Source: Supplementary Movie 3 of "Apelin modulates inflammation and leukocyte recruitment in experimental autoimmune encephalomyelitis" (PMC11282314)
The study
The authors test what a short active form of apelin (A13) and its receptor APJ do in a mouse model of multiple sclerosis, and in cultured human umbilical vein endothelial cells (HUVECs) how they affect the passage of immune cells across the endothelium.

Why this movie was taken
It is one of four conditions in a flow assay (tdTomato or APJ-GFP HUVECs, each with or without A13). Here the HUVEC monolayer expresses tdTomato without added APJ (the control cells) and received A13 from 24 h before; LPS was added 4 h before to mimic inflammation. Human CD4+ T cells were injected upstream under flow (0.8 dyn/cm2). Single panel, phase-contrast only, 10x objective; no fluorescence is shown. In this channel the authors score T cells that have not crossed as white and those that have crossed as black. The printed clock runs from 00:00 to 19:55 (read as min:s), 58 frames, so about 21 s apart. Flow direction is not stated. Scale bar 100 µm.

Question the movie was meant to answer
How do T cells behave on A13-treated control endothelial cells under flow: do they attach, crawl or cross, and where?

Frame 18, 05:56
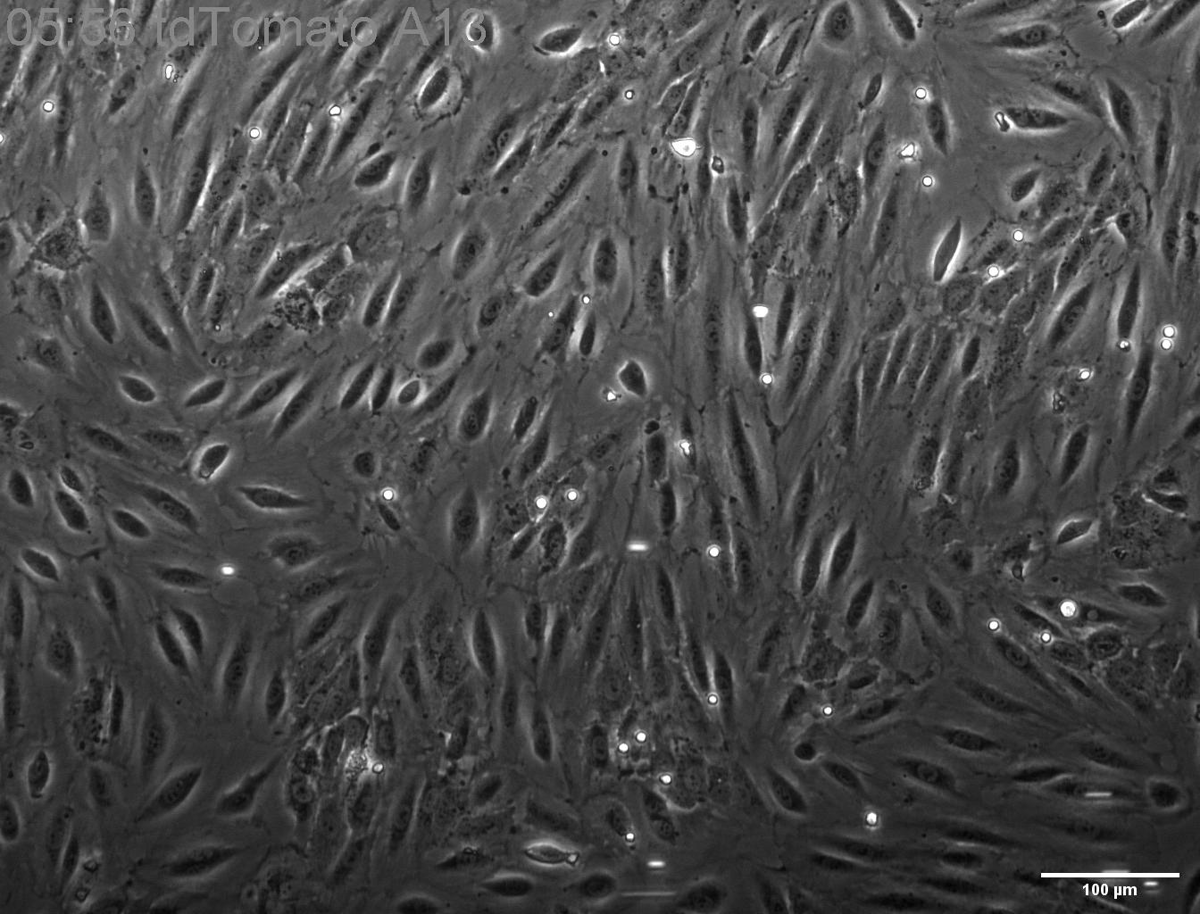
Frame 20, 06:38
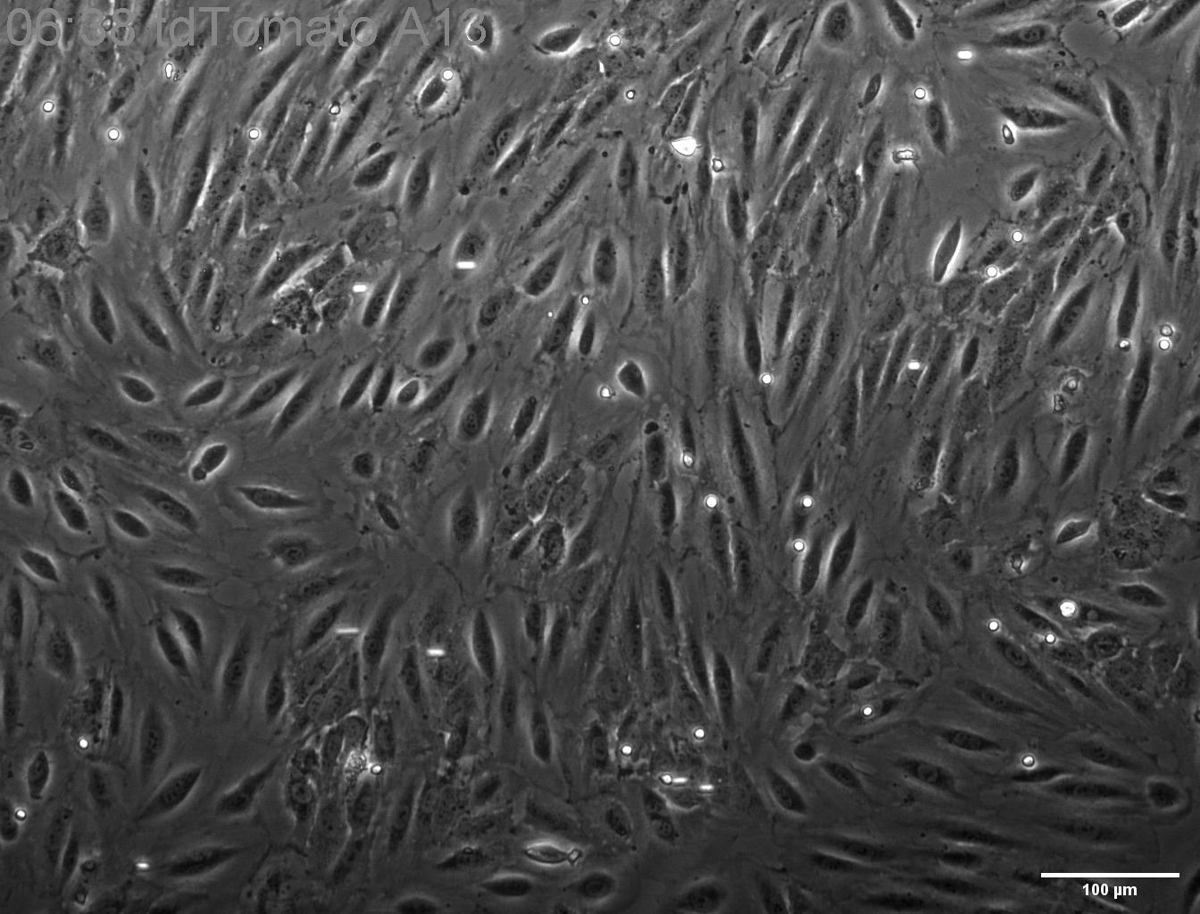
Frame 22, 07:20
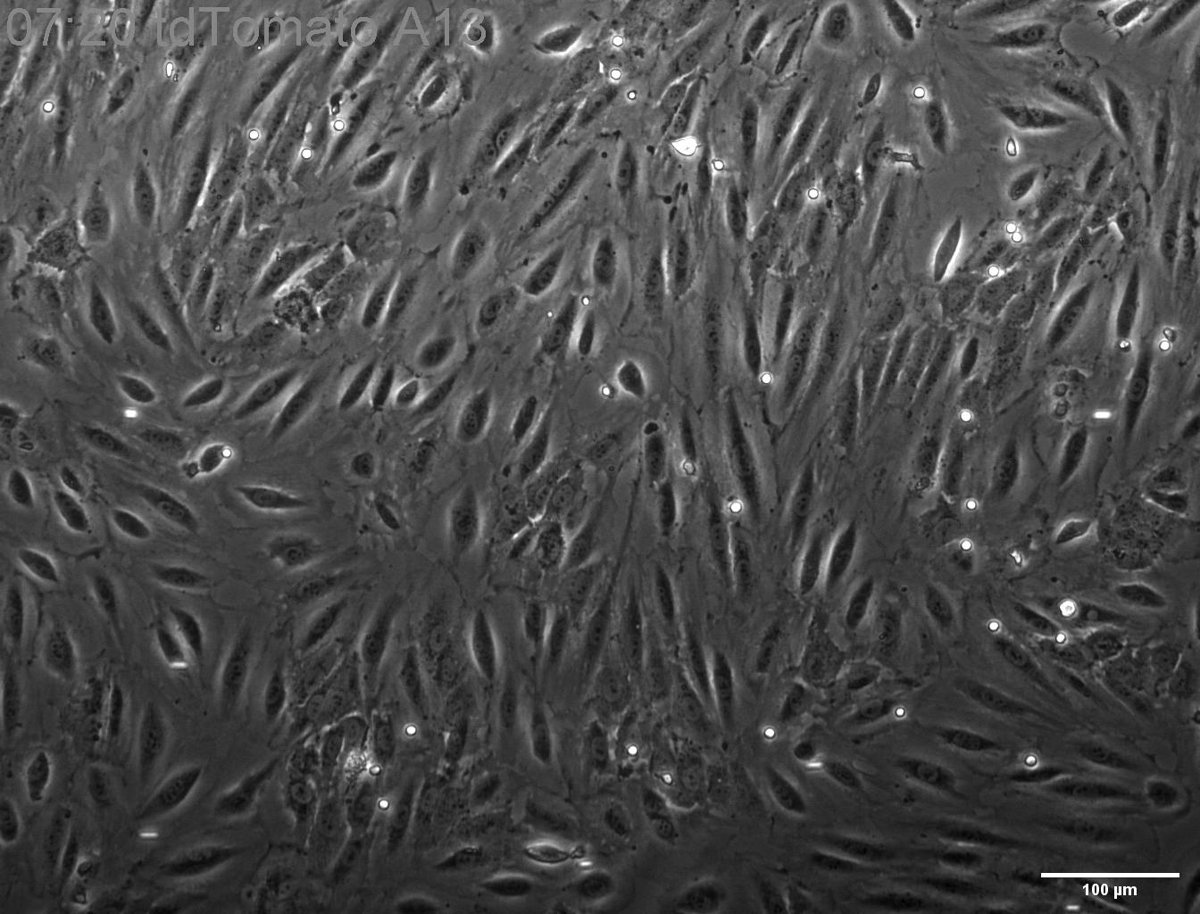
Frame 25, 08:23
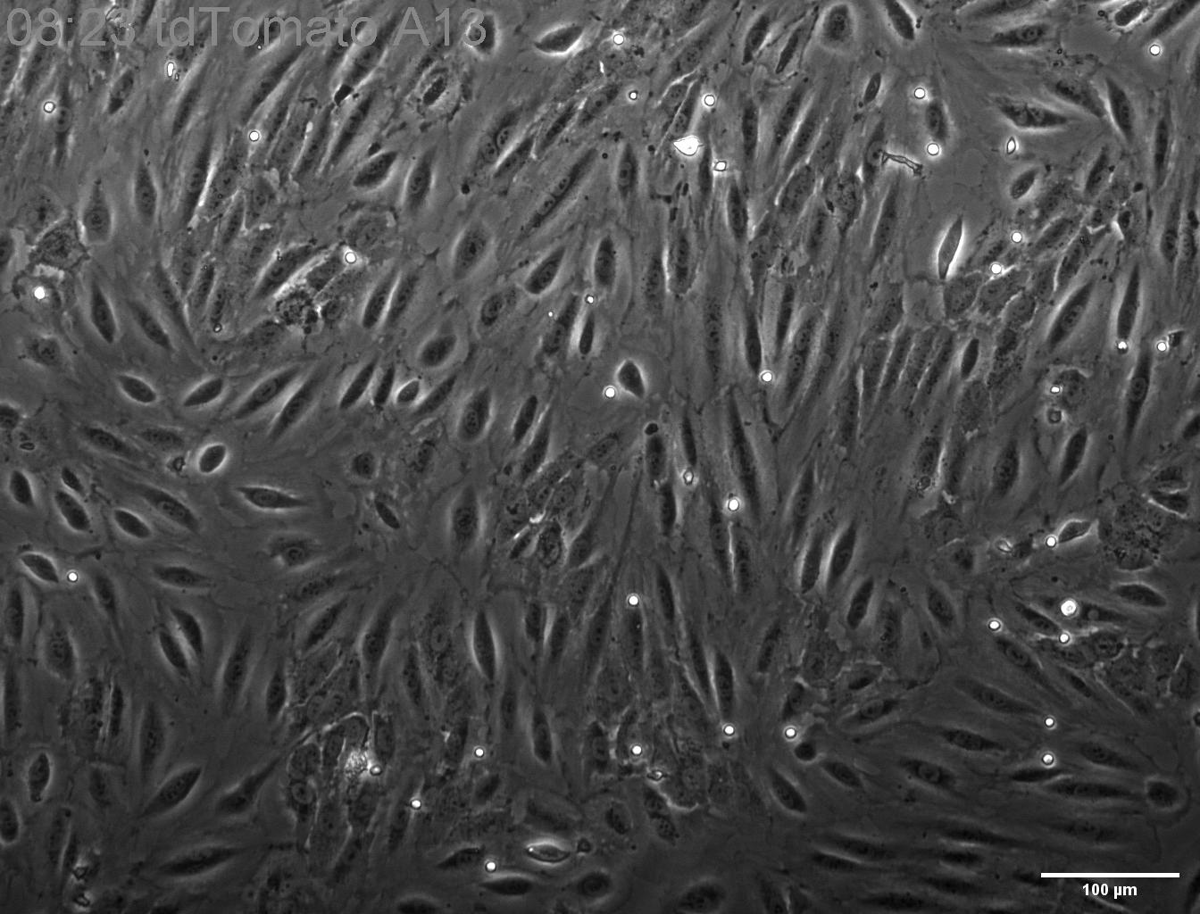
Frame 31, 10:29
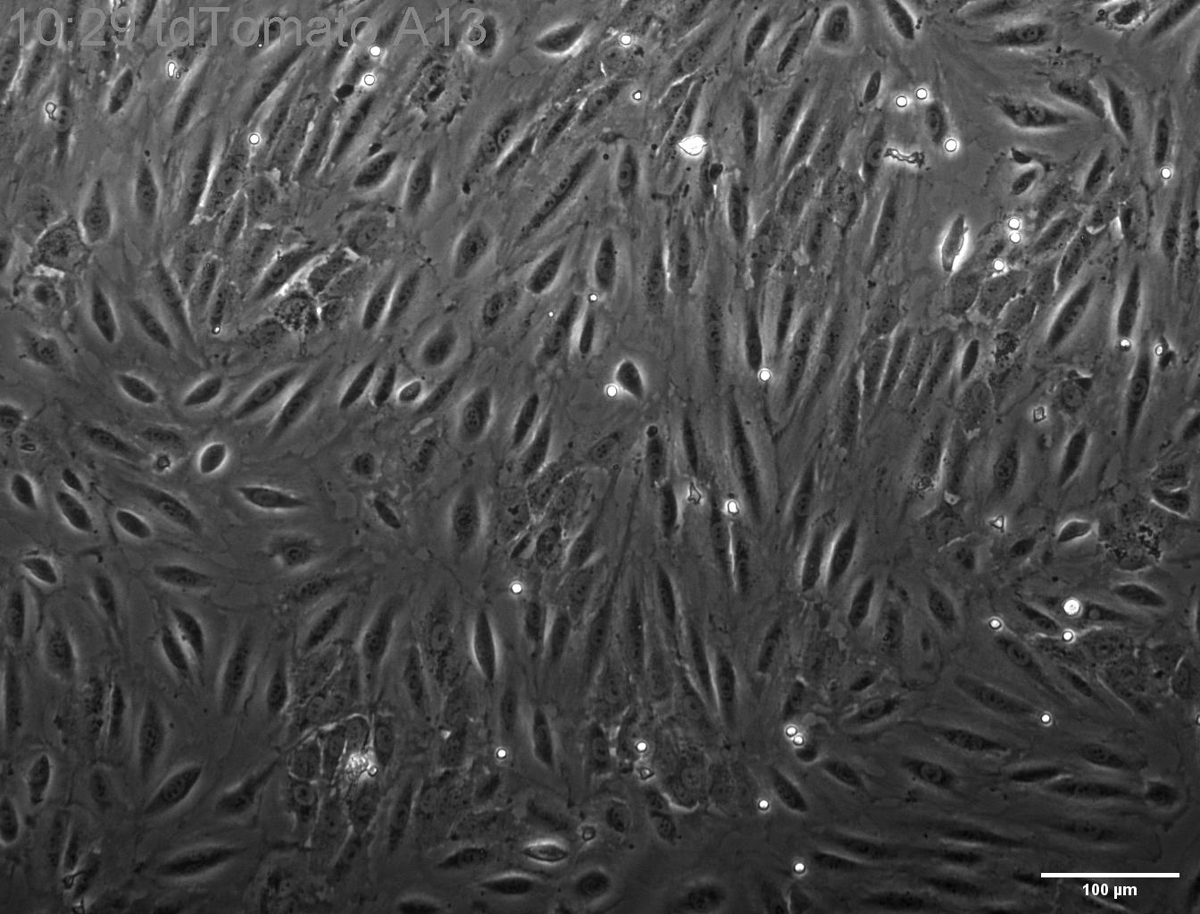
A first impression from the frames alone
Crossings seem enriched on stressed, granular endothelium. Frames: several of the roughly dozen lasting darkenings are on or beside granular endothelial cells (right patch 09:05, two lower patches 17:07-18:10, upper-right granular border 13:37-13:58), although such cells make up a minority of the monolayer. Round T cells also gather on these patches. Inference: stressed or dying endothelial cells may be stickier (phosphatidylserine, more ICAM-1) or leakier and act as portals. If so, A13 treatment could change crossing by changing how many stressed cells there are, not only by altering healthy junctions.

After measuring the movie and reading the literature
T cells may mildly favour granular endothelial patches
In four movies of blood-vessel-lining cells, 13 of 31 clear T-cell crossings lay on or beside grainy, crowded patches where about 7 were expected by chance, but in the movie in question it was only 4 of 10 against 2.3, and neither cell death nor the drug could be shown to be the reason.

What is lacking comes first. Nothing here tests whether granular cells are stressed or dying; scoring was not blind; repeat crossings at one site were counted separately. In Movie 3 alone the claim is not significant under the primary mask.

An endothelial sheet is rarely uniform. Movie 3 shows patches of small, packed cells full of dark granules among smooth spindle cells, and the first reader saw T cells turn black, the sign of crossing, on or beside them. Those events are real: two at the upper-right patch at frames 40-45, one at lower centre by frames 44-48, one at lower left at frames 48-51. A further right-hand site is inferred. But 6 of 10 strict crossings lie elsewhere.

I mapped granularity before T cells arrived and compared positions with shifted maps. In Movie 3, strict crossings are 4 of 10 against 2.3 expected (P 0.18), and all 7 of 16 against 3.7 (P 0.095). Arrested T cells are at chance, 9 of 38 against 8.8, so general gathering on the patches is not confirmed there. Pooled over four movies, strict crossings are 13 of 31 against 7.2 (P 0.016; 0.004-0.075 over five masks) and arrests 57 of 145 against 33.4 (P 0.0003). Crossing relative to arrest is not enriched under the primary mask (odds ratio 1.3, P 0.47) and reaches P 0.02 in one of five. A mild preference, pooled mainly following arrest, is my best reading, but Movie 3's chance-level arrests and Movie 4's 0 of 2 speak against it.

The dying-cell portal is undecided and weakly supported. One crossing sits beside a rounded cell; one degenerating cell shows none while neighbouring borders do. Crowding is 1.45-1.62 times higher in patches, though granularity predicted crossing better in a model that ignores spatial dependence.

The A13 suggestion cannot be judged: granular area goes down with A13 in tdTomato cells and up in APJ cells by a relative threshold, and the reverse by a fixed one.

The source paper measures adhesion, crawling and route (Fig. 5) but, in the passages read, not granular cells. Uneven ICAM-1 is known to set neutrophil hotspots (PMC9827561), and senescent endothelium attracts neutrophils (PMC12181458). Left as new is a possible morphological marker of such sites for CD4 T cells. Blinded scoring of the authors' full-rate recordings, with ICAM-1, senescence and viability stains, would settle it.

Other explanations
1. Chance, clustering of events and non-blind curation (about 35%). For: Movie 3 strict 4/10 vs 2.3, P 0.18; near-repeat sites in Movies 1 and 3. Against: pooled strict P 0.016, and Movies 1 and 2 point the same way.
2. Stressed or dying cells as portals, the reader's reading (about 10%). For: one crossing beside a bright rounded cell at lower left; one mask gives excess crossing over arrest (P 0.02). Against: one overtly degenerating cell in the upper-right patch (f24-51) had no crossing in the strips seen, while two neighbours' borders did. Two cells decide nothing; granularity is not a death marker. No viability test can be run.
3. Crowding alone, more cells and borders per area (about 10%). For: dark-blob density, a nucleus proxy that may count granules, is 1.45-1.62 times higher in islands, r 0.59-0.71. Against: in a joint logistic model granularity keeps its coefficient (1.96, bootstrap 0.80-3.36) and crowding does not (0.12, -0.99 to 1.55), ignoring spatial dependence; in Movie 3 crossings sit at median crowding percentile 0.42.
4. Artefact: dark nuclei and bright EC borders mimic T cells in patches. Real: 54 of 199 deduplicated arrest tracks were removed by eye, 21 of 35 in Movie 4. Curation limits but does not exclude it.
5. A13 changes the number of stressed cells: cannot tell. Area above 1.35x each movie's median: tdTomato 0.23 to 0.13 with A13, APJ 0.12 to 0.22. Area above a fixed threshold gives the reverse: tdTomato 0.01 to 0.28, APJ 0.26 to 0.07. The sign depends on the metric; one field per condition and sharpness differs.

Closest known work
Nearest: PMC9827561 (opened, passages): neutrophil adhesion and crossing hotspots on cultured endothelium set by uneven ICAM-1. Same: crossing sites are not random and adhesion hotspots can become crossing hotspots. Differs: neutrophils, TNF, ICAM-1 measured; no granular morphology in the passages read.
PMC12181458 (opened, passages): senescent mouse lung ECs raise ICAM-1, and neutrophils localise near them and transmigrate more. Differs: induced senescence, neutrophils, adhesion and transwell assays.
PMC10407253 (opened, passages): adhered neutrophils promote later adhesion and crossing at the same place, another route to clustering.
PMC3527188 (opened, passages): mixed senescent/young HUVEC sheets have disrupted junctions and leak; no leukocyte test in the passages read.
PMC8437435 and PMC10503216: abstract openings only.
Left as new: only the possible link, for CD4 T cells under flow, with granular patches seen in plain phase contrast; no paper found reports it.

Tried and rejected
Plain last-minus-first dark threshold: over 100 objects in Movie 3, mostly moved EC nuclei; replaced by a temporal detector plus strips. Uncurated arrests overstated enrichment: Movie 4 30/46, but 6/14 after removing bright EC borders; Movie 3 23/66 vs 15.3 uncurated, 9/38 vs 8.8 curated. T cells still bright at the end of Movie 3: 5/17 near patches vs 3.9, P 0.30, uncurated. Dwell time used uncurated tracks and is not relied on: Movie 3 13.3 vs 12.9 frames near/far, no difference. Reversible darkenings in Movies 2 and 4 show black phase alone does not prove crossing; excluded. Not run: blinded scoring, a patch-level test that treats repeat crossings at one site as one event, a by-movie crossing-versus-arrest test, and any marker stain.

